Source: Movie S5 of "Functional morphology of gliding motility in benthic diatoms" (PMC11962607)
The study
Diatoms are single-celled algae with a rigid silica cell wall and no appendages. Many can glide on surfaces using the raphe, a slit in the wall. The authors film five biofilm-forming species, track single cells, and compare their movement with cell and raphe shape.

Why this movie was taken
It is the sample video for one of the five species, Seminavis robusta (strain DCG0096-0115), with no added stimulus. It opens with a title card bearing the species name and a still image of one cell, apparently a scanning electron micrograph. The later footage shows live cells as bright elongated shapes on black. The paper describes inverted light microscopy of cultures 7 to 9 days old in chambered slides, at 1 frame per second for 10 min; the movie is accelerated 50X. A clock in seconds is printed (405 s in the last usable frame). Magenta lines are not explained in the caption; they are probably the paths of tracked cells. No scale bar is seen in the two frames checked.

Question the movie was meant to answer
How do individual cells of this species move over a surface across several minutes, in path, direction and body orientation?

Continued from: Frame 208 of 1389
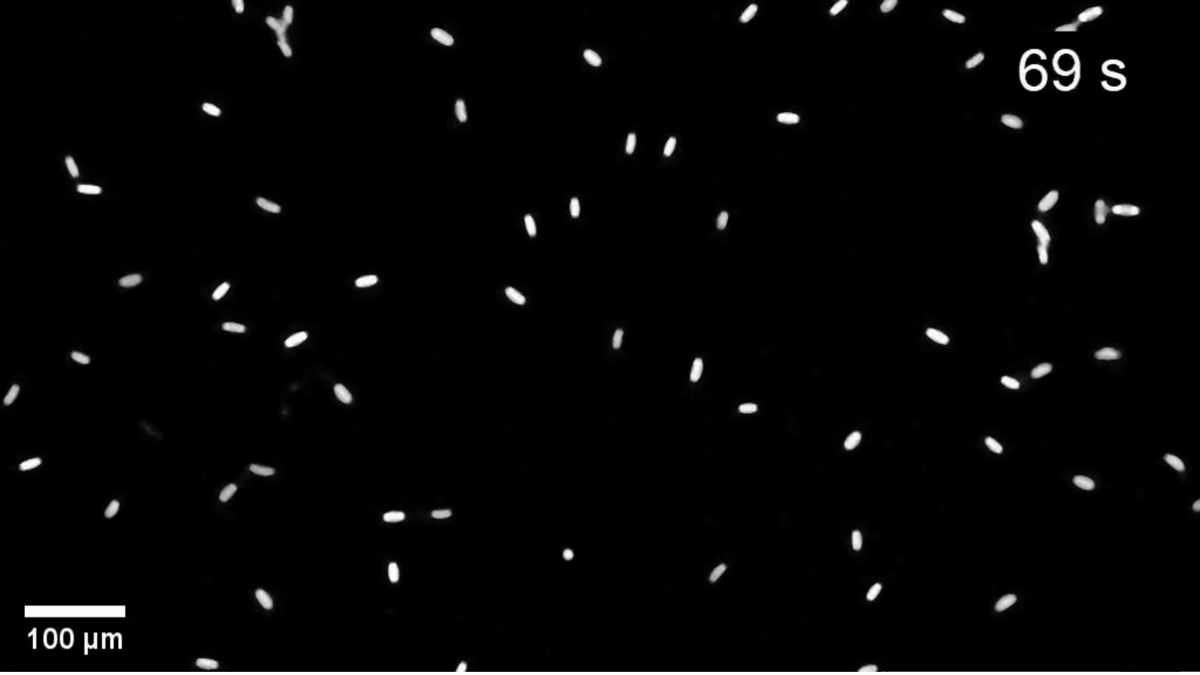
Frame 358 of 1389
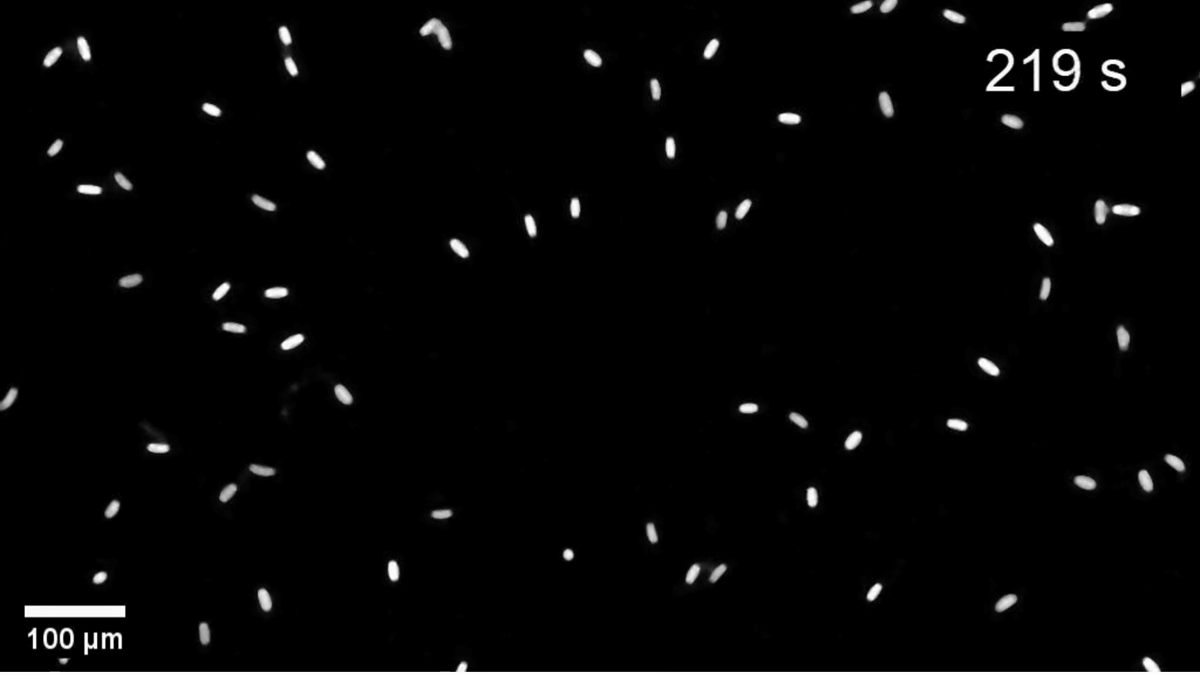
Sustained gliding by *S. robusta* now draws long arcs, with the body axis turning along the path. One cell left of centre in the field passes a resting neighbour near 93 s, rises, levels off, passes a second by 195 s and descends beyond it, covering roughly 400 µm at about 3 µm/s. Both neighbours stay put. The upper cell of the trio below the clock also departs on an arc, at about 2 µm/s, turning in the same clockwise sense. The off-centre, nearly straight raphe could bias traction this way, but two cells are weak evidence.

Reversal recurs without contact: a lone cell advances about 100 µm until 195 s, then backs up some 40 µm along its axis. The trio's other two cells part, partly close up, and part again.

Contact can coincide with movement of a resting cell, widening my earlier picture: to the trio's lower right, one appears to swing nearly upright after a glider arrives, pushed or self-driven. A T-shaped pair nearby and many lone cells stay idle throughout.

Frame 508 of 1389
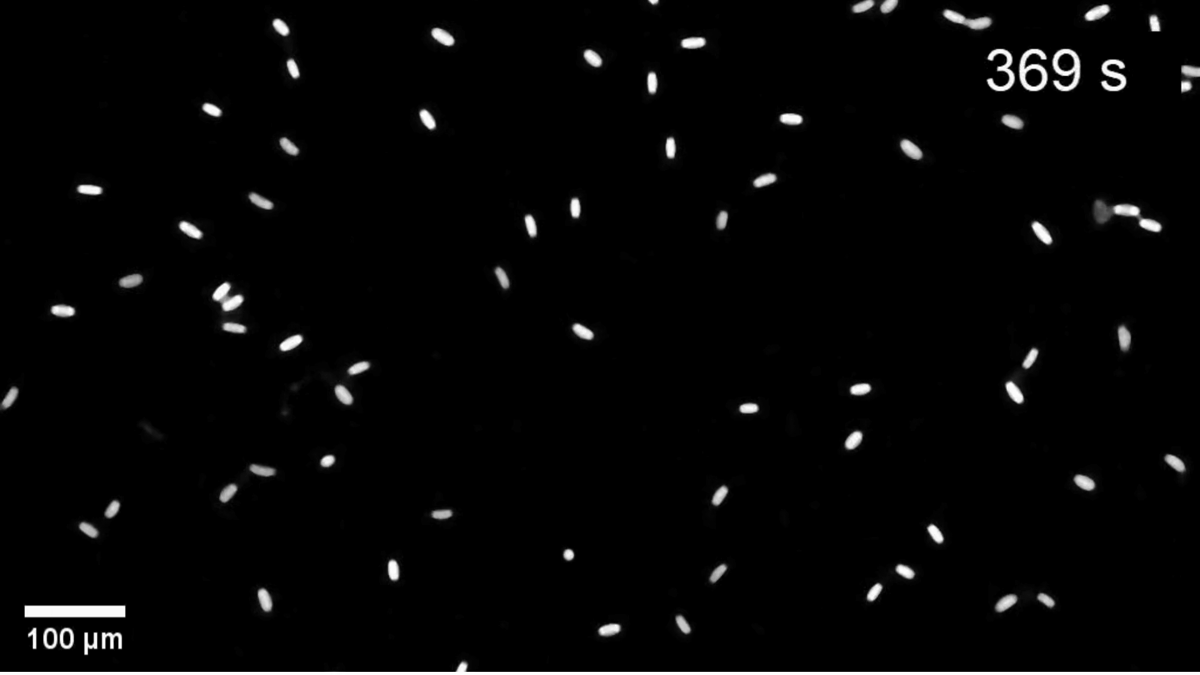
Reversal in *S. robusta* now proves to be more than running the same curve backwards. The cell on the long arc, left of centre, descends to about 270 s, then backs out of its descent near 294 s. Its body keeps rotating clockwise through the reversal, so it bends onto a new path instead of retracing the old one. A fixed curve set by the raphe alone should retrace, so traction probably shifts between poles or raphe branches.

Others arc counterclockwise, which weakens my hint of a shared turning sense. One, right of centre, rests until 243 s, pivots roughly 40° by 270 s, then glides about 100 µm at 1 µm/s: here a pivot does precede a new course.

Left of centre, a resting cell blurs at 318 s as a glider crosses it, then sharpens unmoved, perhaps briefly tilted but still adherent. My "idle" T-shaped pair also changes: its upright member dims and blurs from 345 s, possibly tipping out of focus, as a newcomer reaches its partner.

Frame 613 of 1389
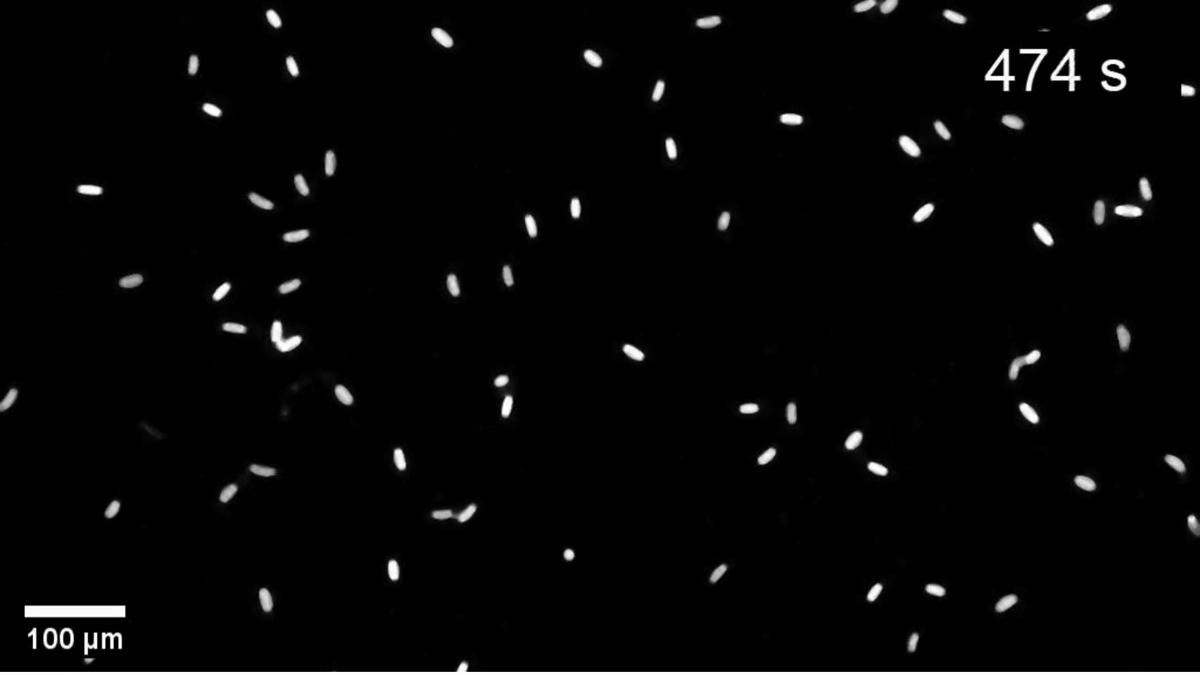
Backing up now works as a way around an obstacle. Left of centre, one *S. robusta* cell glides at about 3 µm/s into a gap between resting neighbours by 423 s, backs out roughly 30 µm by 438 s, then re-enters and emerges beyond them by 474 s; the neighbours stay put. Brief traction reversals probably let the rigid cell try a slightly different approach, though random reversal would look the same.

Nearby, a cell leaves its resting partner, stops, turns nearly upright by 438 s, then glides down onto another resting cell: a second pivot preceding a new course.

Contact outcomes still differ. Near the field's centre, an arriving short-looking cell, perhaps tilted, stops while the halted cell it meets pivots, pushed or self-driven. Another glider covers nearly 400 µm at almost 4 µm/s.

The blurred upright member of the T-shaped pair sharpens in place by 423 s, supporting temporary tipping rather than detachment.

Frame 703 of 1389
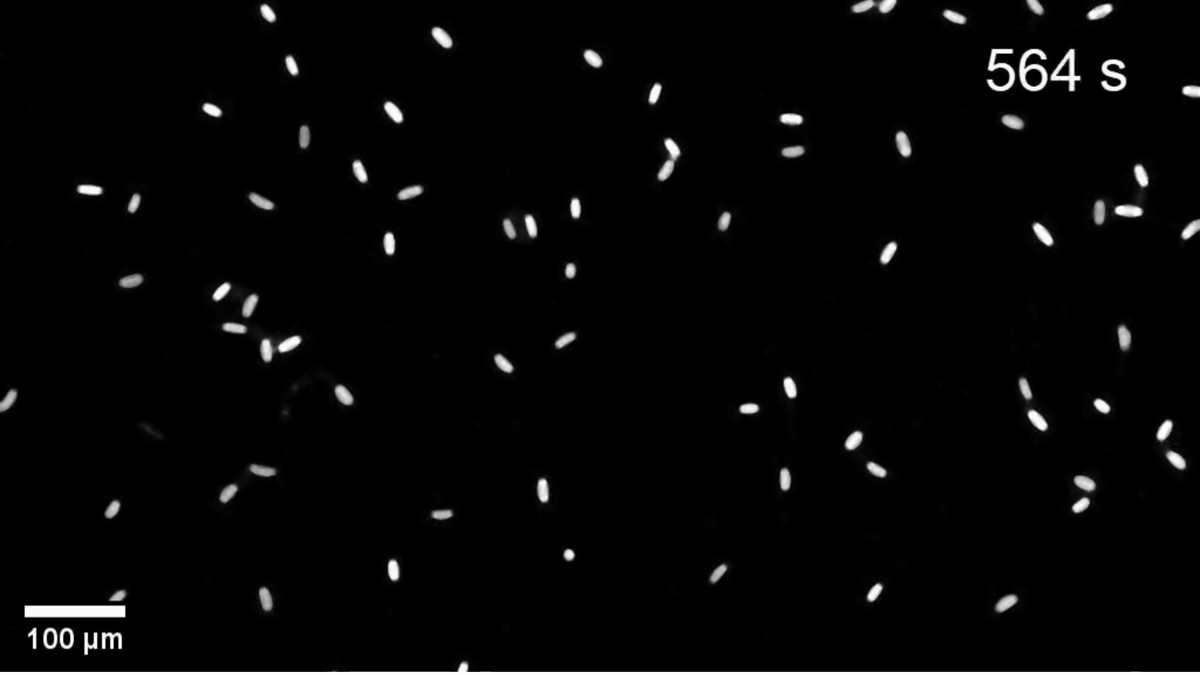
Reversal in *S. robusta* can also make a cell shuttle, so the departure onto a new path that I described earlier is not a rule. Left of centre, a dim cell passes a resting neighbour, advances until about 500 s, backs more than 100 µm past it until about 540 s, where it runs up against the short-looking cell and its companion, then returns to the neighbour's side by 564 s. It never turns round and roughly retraces its path, as expected if traction switches direction repeatedly while its balance along the raphe stays similar.

Nearby, a glider covers about 240 µm at 3 µm/s, meets a cell crossing its path near 549 s, then backs off about 30 µm while the other continues. Contact may have triggered this reversal and the dim cell's second one, but the dim cell's first came without touching anything.

The short-looking cell glides away from its partner, is met again near 519 s, and leaves once more. It stays short throughout, so it may be a genuinely smaller cell, not one briefly tilted as I suggested.

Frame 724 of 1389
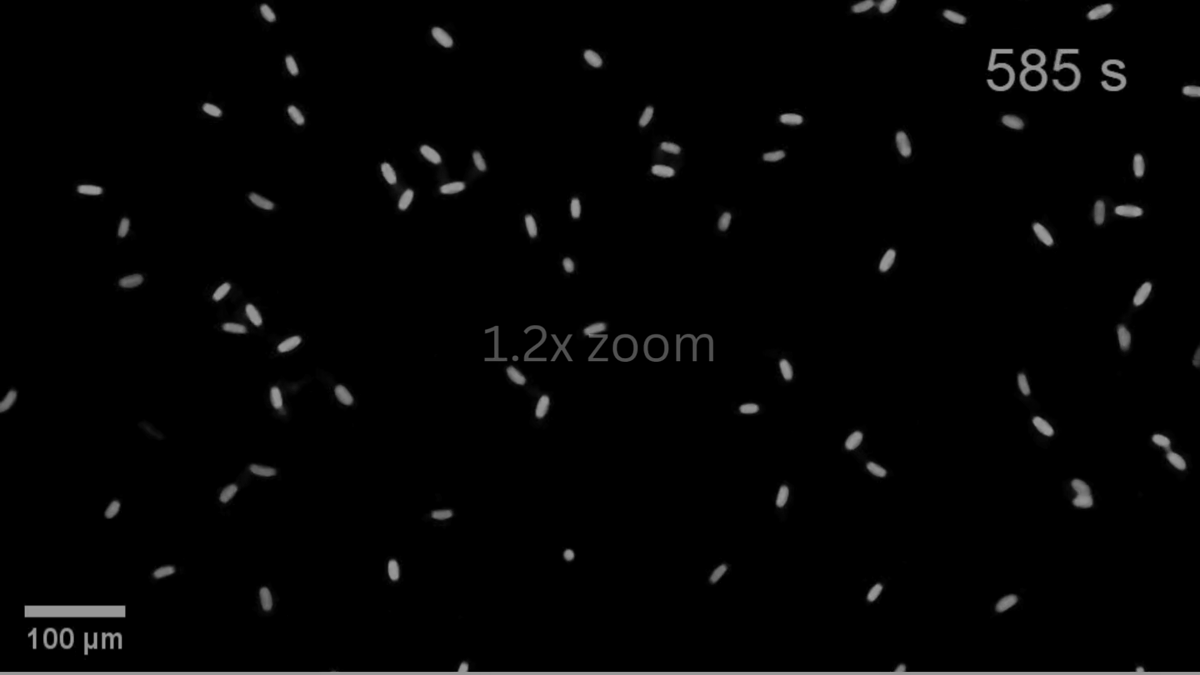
Turning in *S. robusta* now reaches roughly a half-turn. Among the loose group left of centre, one cell swings about 90° by 567 s, drifts sideways nearly level, then swings again to stand steep by 579 s, while its midpoint shifts only about 30 µm. If the sense stays clockwise (the first jump is ambiguous), the cell turns almost end for end, which pole-switching traction alone would not do. Off-axis or unequal traction between the raphe branches is a likely cause.

Four others glide in around it at about 2–3.5 µm/s, one leaving a resting neighbour. They come from different sides, so this may be chance crowding; directed attraction cannot be judged from one event.

Near the top centre, a touching pair pivots into parallel, separated positions, again showing that contact is not lasting attachment. Left of the group, a dim resting cell brightens and shifts about 20 µm between 573 and 579 s, perhaps settling flatter onto the surface as traction begins. The later dimming everywhere is a video fade.

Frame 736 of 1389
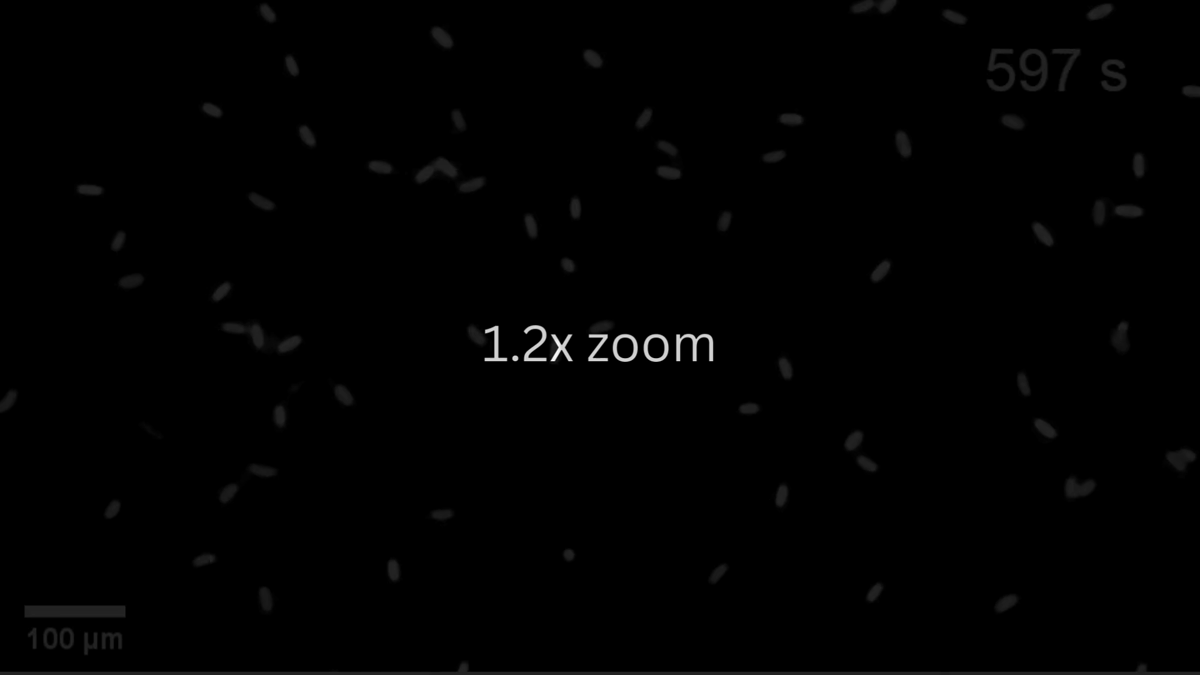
The *S. robusta* crowd left of centre is now loosening and regrouping, which fits chance traffic better than lasting attraction. One member glides away lengthwise by about 45 µm in 12 s (nearly 4 µm/s) and another drifts off more slowly, while two converge and meet at an angle by 597 s. One of these two had already nearly stopped at 594 s, so contact may have held it there or it may simply have paused.

At the group's edge a steep cell, probably the one that made the half-turn, swings to almost level by 591 s and then holds still. The shortest reading is about 125° clockwise with little travel, again suggesting off-axis or unequal raphe traction that switches off abruptly.

Near the right edge, a glider runs onto a resting cell until their outlines merge. Below and to its left, a touching pair folds together by 588 s and then opens into a wide V by 597 s, so contact leaves cells free to pivot. Many others stay idle as the recording nears its end.

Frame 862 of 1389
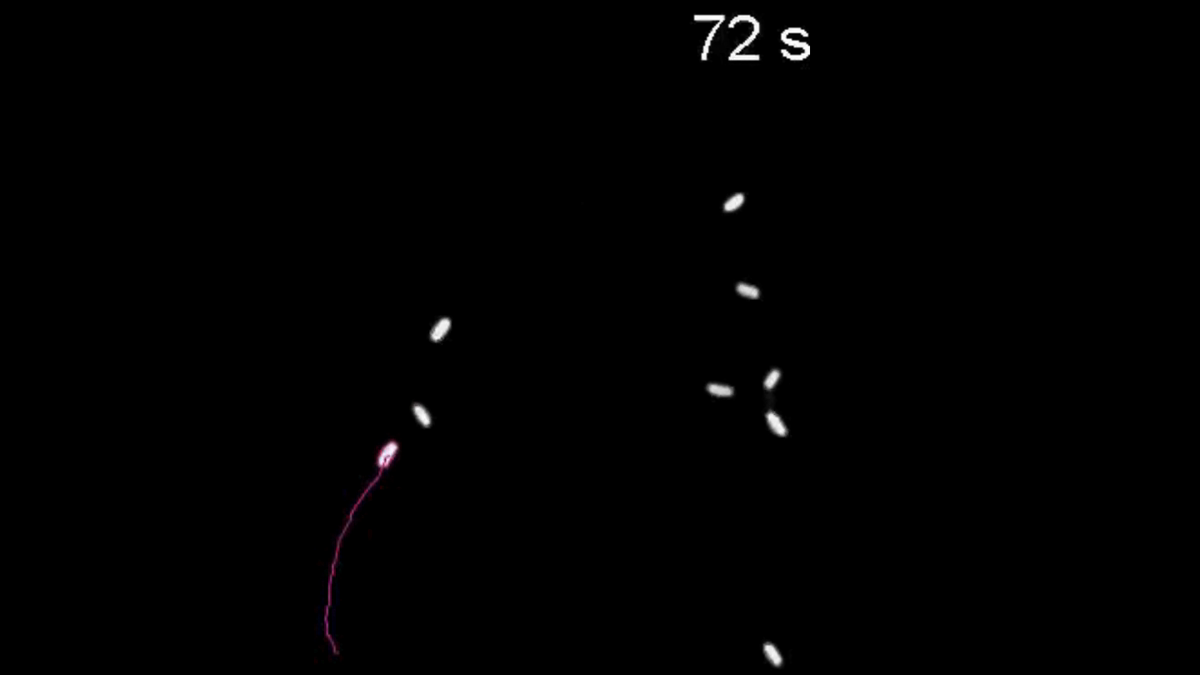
The followed *S. robusta* cell sustains a smooth clockwise arc, its body axis turning with its path. The trace records where it has been: roughly 180 µm by 72 s, at a steady 2–3 µm/s if the 1.2x zoom applies to the earlier scale bar, which the cells' larger apparent length supports. Nearly constant speed with gradual turning suggests continuous traction along the raphe with a small sideways bias, perhaps from its off-centre position. The clock has restarted, and the resting cells match no arrangement seen before, so this is probably another field and an independent example.

The cells to its right show other modes. One sweeps clockwise by about 100°, mostly between 12 and 21 s, swings back nearly 30° by 33 s, then creeps off; it shifts only about 30 µm by 63 s, probably through unequal traction that changes sign. Below it, two cells pass side by side in opposite directions at about 0.5 µm/s; one then speeds up to about 3 µm/s and nears a newcomer. Two others stay put, making drift unlikely.

By 72 s a fast arrival, about 5–6 µm/s if correctly matched, lies just ahead of the followed cell; its response is not yet visible.

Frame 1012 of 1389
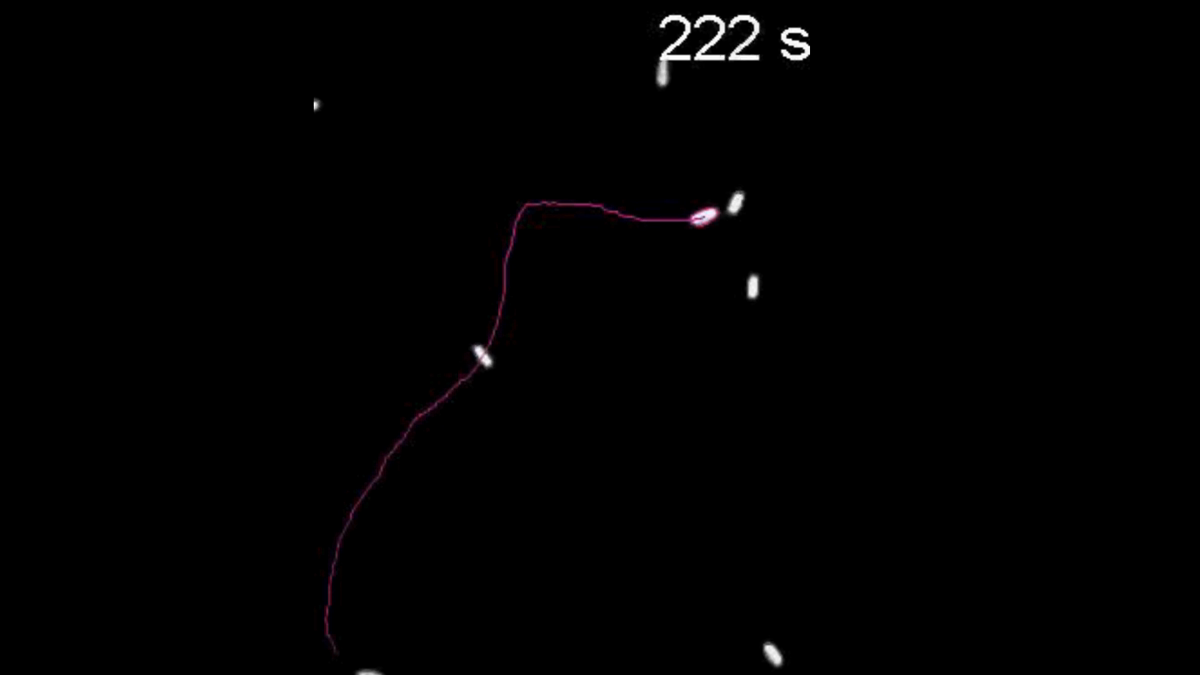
The followed *S. robusta* cell glides on without a break, but its turning sense flips, so the steady sideways bias I suggested from its off-centre raphe cannot alone explain its course. It covers roughly 400 µm in 150 s at 2–3.5 µm/s: the clockwise arc flattens by 96 s, bends counterclockwise to nearly upright by 147 s, then turns about 90° within roughly a body length before 171 s. No neighbour touches it at this corner, so the turn probably comes from a shift in traction along the raphe; a pivot combined with reversed drive would look similar. It now nears a resting cell that has already swivelled about 30° in place.

The fast arrival leaves downward past it without stalling either cell. Another glider passes beside a resting cell near the bottom edge by 198 s without displacing it.

By 222 s a dim cell, after moving left at about 2.5 µm/s, lies across the followed cell's old path. Its axis crosses the path, giving no sign that it is following a mucilage trail.

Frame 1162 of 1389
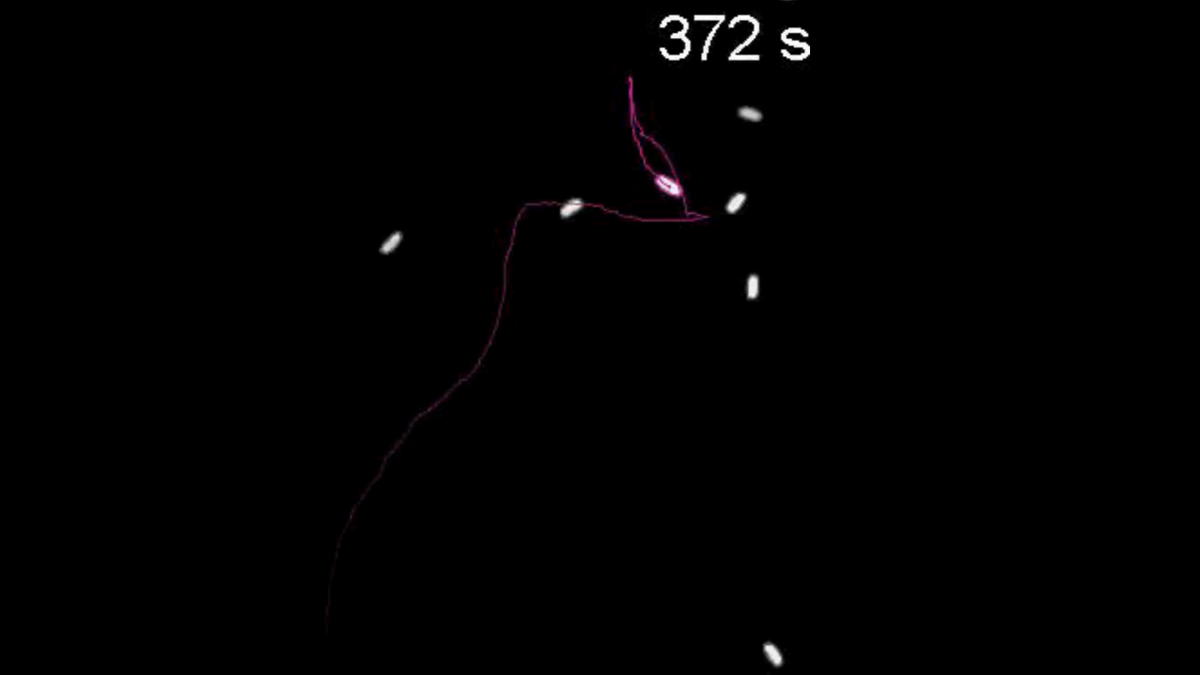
The followed *S. robusta* cell now breaks its sustained run with repeated drive reversals. It stops pole-close to the resting cell, backs off about 20 µm, swings its axis nearly a right angle counterclockwise by 246 s and leaves on a new course with the same pole leading as before. A brief reversal plus unequal traction between raphe branches would work like a three-point turn. The cell then advances in bursts of about 3 µm/s separated by near-stops around 280 s and 297 s, slows to a halt by 321 s, and backs out without turning round, at up to about 3 µm/s. Its return starts along the outward path, then diverges as its axis rotates, so traction balance probably shifts again.

At the second halt a glider crosses close ahead with a visible gap, so a trigger is possible but unproven. The dim cell reverses twice with nobody near it, which suggests that switching can be spontaneous.

The resting cell stays put throughout. Another glider reaches the followed cell's old path by 372 s, but its axis lies oblique to it, so trail-following still lacks support.

